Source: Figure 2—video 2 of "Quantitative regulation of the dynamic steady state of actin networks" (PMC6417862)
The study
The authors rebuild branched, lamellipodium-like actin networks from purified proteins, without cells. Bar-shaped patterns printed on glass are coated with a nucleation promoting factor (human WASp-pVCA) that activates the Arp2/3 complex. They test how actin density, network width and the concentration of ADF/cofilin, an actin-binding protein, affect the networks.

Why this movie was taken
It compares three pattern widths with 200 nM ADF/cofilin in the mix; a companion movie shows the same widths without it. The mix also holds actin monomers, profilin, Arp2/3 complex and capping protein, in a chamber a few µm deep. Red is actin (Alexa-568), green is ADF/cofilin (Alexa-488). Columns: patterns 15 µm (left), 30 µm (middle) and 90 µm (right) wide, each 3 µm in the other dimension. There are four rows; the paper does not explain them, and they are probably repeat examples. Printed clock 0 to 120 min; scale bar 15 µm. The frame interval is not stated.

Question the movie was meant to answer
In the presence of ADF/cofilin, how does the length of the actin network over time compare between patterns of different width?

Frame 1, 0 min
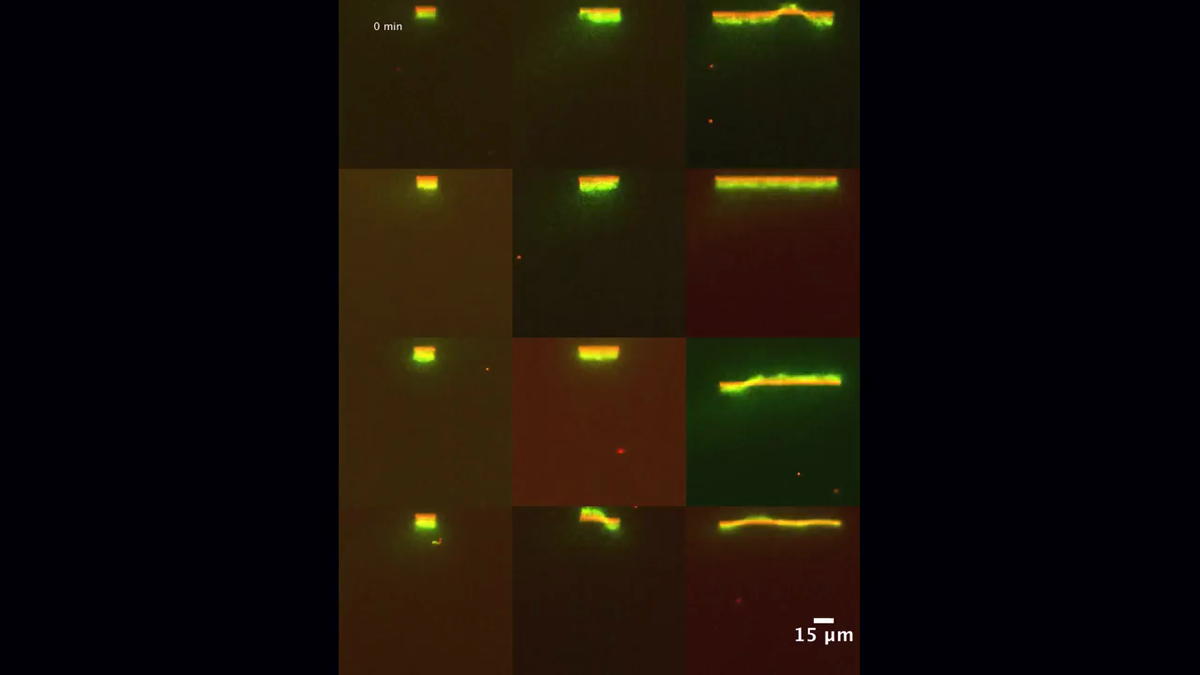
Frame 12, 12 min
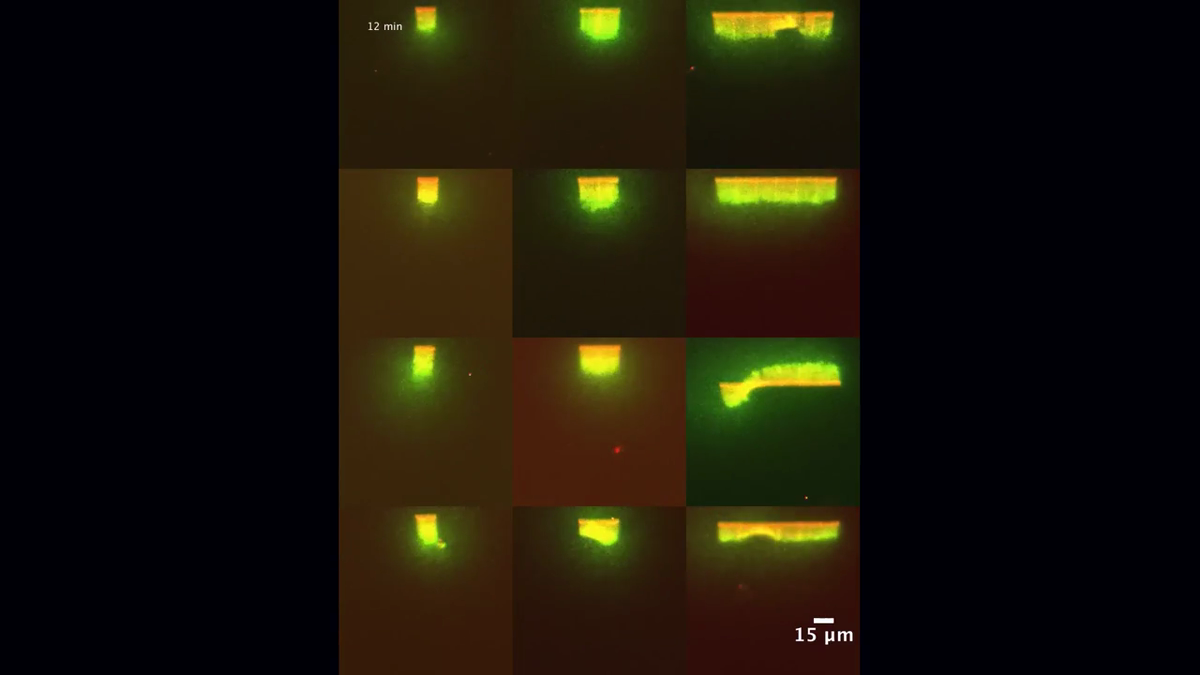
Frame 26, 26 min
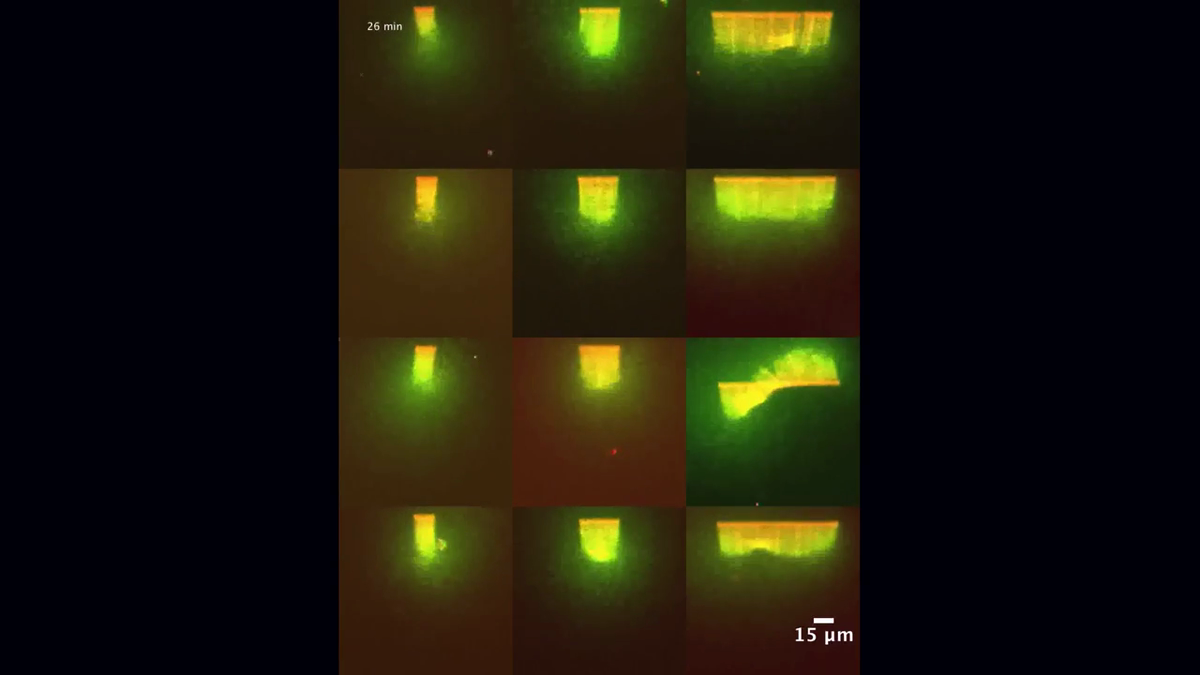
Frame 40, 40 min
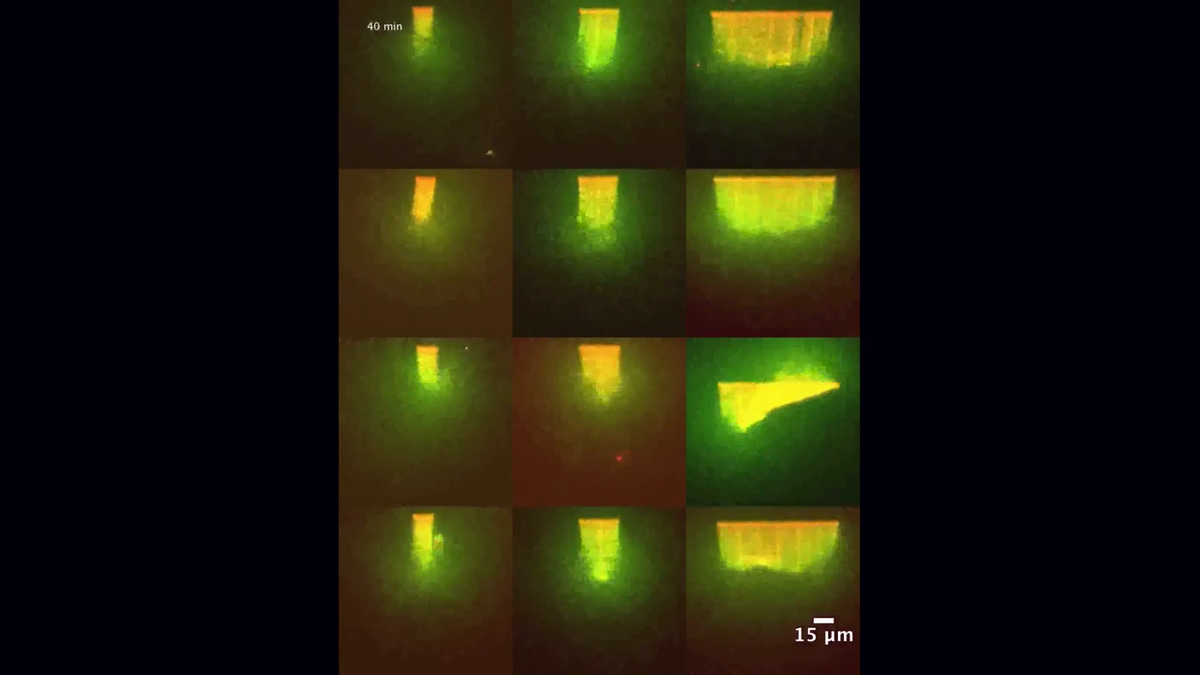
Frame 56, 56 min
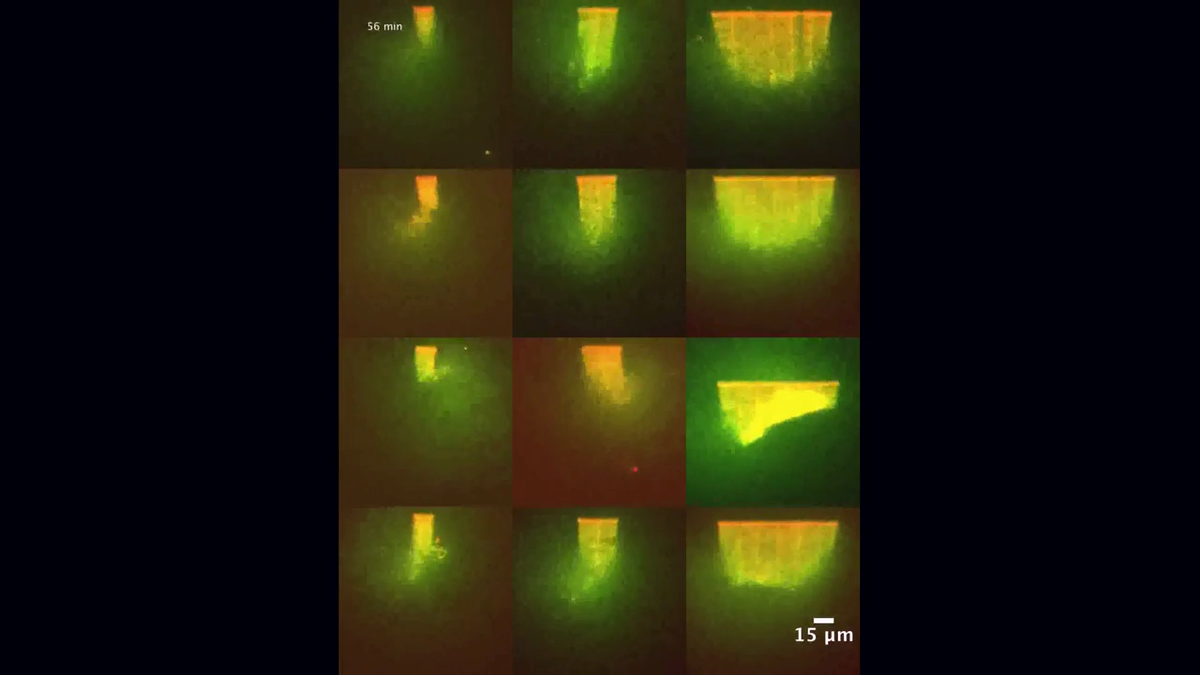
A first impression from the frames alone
The smaller side wins the tug-of-war over the bar. Seen: at the start the lobe on the upper side occupies most of the bar and the downward part only about the end quarter to third. Yet the downward part spreads steadily along the bar and owns all of it by about frame 49. In the top and bottom wide networks the minority segment was instead pulled over to the majority within the first 10–15 min. The earlier explanation, that the larger part drags its neighbour, therefore fails here. The losing lobe looks more ADF/cofilin-rich and less actin-rich than the winner from early on. Inference: actin density or stiffness, or a bias in where WASp-pVCA sits across the 3 µm bar, may decide the winner more than the length of bar occupied. The takeover moves as a front along the bar, so it may be a mechanical zipper.

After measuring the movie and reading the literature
A smaller actin sheet displaces its larger rival
On one 90 µm bar, an actin sheet that began on about a fifth of the bar's length spread along it until, within about 50 minutes, the larger sheet on the opposite side was gone, apparently drawn back across the bar.

The decisive tests are missing: nobody cut the junction, imaged the activator, or filmed many split bars with and without ADF/cofilin. What follows is one long case and three short ones.

These actin sheets are built on a printed line of activator in a chamber 4.5 µm deep. They rise, meet the ceiling and bend to one side. In this movie 4 of 12 begin split, one stretch bent up and another down.

The reader's case is real. In the third-row wide network the lower sheet holds 21% of the bar at 0 min and the upper 73%. The lower share reaches about half at 18-24 min, pauses, then runs to the far end by 42 min; the last upper remnant goes by 52 min. Both sheets had lengthened at about 0.8 µm/min, so the winner was not simply faster.

The loser does not just dissolve. In the same columns its outer edge retreats while a smooth edge advances on the other side, and a bright, sharply bounded patch is left that later moves outwards with the winner. The flipped bump in the top wide network leaves a similar mark. I read this as a connected sheet being drawn back across its bar. ADF/cofilin probably helps: the upper edge is ragged and stops lengthening at 26 min.

A general zipper is not supported. The front is clear in 1 of 4 splits. The two wide bumps kept their width until 6-8 min, then went within 2-4 min, and the big upper lobe lost height more than it was swept from one end.

Nor is it settled why the smaller part won. It did so clearly in 1 of 4 splits, arguably 2. The loser had 6-9% less actin signal at matched distance and almost the same ADF/cofilin signal, on a partly saturated display; "cofilin-rich loser" fails. All 4 splits ended downwards. Crops may have been oriented by outcome, or something shared, such as flow or tilt, may bias the choice. Fig. 2A at 400 nM shows another network switching from up to down beside a down-pointing neighbour.

None of 4 other movies shows a takeover. The control without ADF/cofilin starts too late, though 1 of its 12 networks carries what looks like a scar.

The text passages and figures checked do not discuss switching. The nearest known result is on activator-coated glass fibres: 32% start with two tails and one usually dominates, leaving the other behind. What remains new is a sheet apparently dragged back across a fixed line, seen at length once: a modest new case of a known kind.

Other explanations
1. Loss of the upper lobe by ADF/cofilin while the lower side grows anew. For: ragged green outer edge and haze, fading from ~30 min, lengthening stops at 26 min at 25 µm; upper loses height in place. Against: matched advance of a smooth lower edge, and a patch much brighter than newly grown network. Likely helper; sole cause ~20%.
2. Common external push. For: 4 of 4 splits resolve downwards; all 12 networks here and 12 of 12 in the control end downwards; in Fig. 2A, 400 nM, the medium-density network points up at 0 and down at 20 min beside a down-pointing neighbour; a particle in the row-3 wide panel moved ~17-24 px down in the first 12 min. Against: crops may be oriented by final direction, making agreement automatic; the particle motion is irregular and could be Brownian; the upper lobe lengthened against any push for 26 min. ~40% as chooser, ~10% as whole cause.
3. More ADF/cofilin on the loser: green differs by a few percent and changes sign. Not supported.
4. WASp-pVCA offset across the bar: NPF not imaged; untested.
5. Display artefact: duplicate frames and saturation exist, but edge positions survive them; <3%.

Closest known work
Nearest, opened (passages): PMC3281059. WCA-coated glass nanofibers with Arp2/3, profilin and CP: 32% initially formed two comet tails, one each side of the fibre axis; one usually attained dominance and the other was left behind; rarely both persisted. Same: linear NPF source, two-sided start, one-sided finish. Left as new: opposite sides split along one fixed bar, and the loser apparently drawn back across it instead of being left behind.
PMC5608943, passages opened: reconstituted lamellipodia on patterns; density differences steer growth. No side-switching in the passages returned.
PMC2738636, abstract only: elastic-gel symmetry breaking on beads.
PMC6417862, source: see above.
Other searches gave nothing closer.

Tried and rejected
Red mass balance: upper sum fell 387k to 102k between frames 25 and 55, lower rose 353k to 944k; new growth, haze and saturation make this no proof of transfer. Particle tracking for flow: automatic tracks mostly locked onto network corners or the scale bar, and the few real ones were irregular. 'More ADF/cofilin in the loser': not supported at matched distance. pVCA position from bar brightness: near saturation and overlaid by actin, no useful offset. 'Takeover time scales with length, so one constant-speed zipper': withdrawn, because the short bumps went abruptly rather than narrowing steadily. First frame-loading attempt failed.

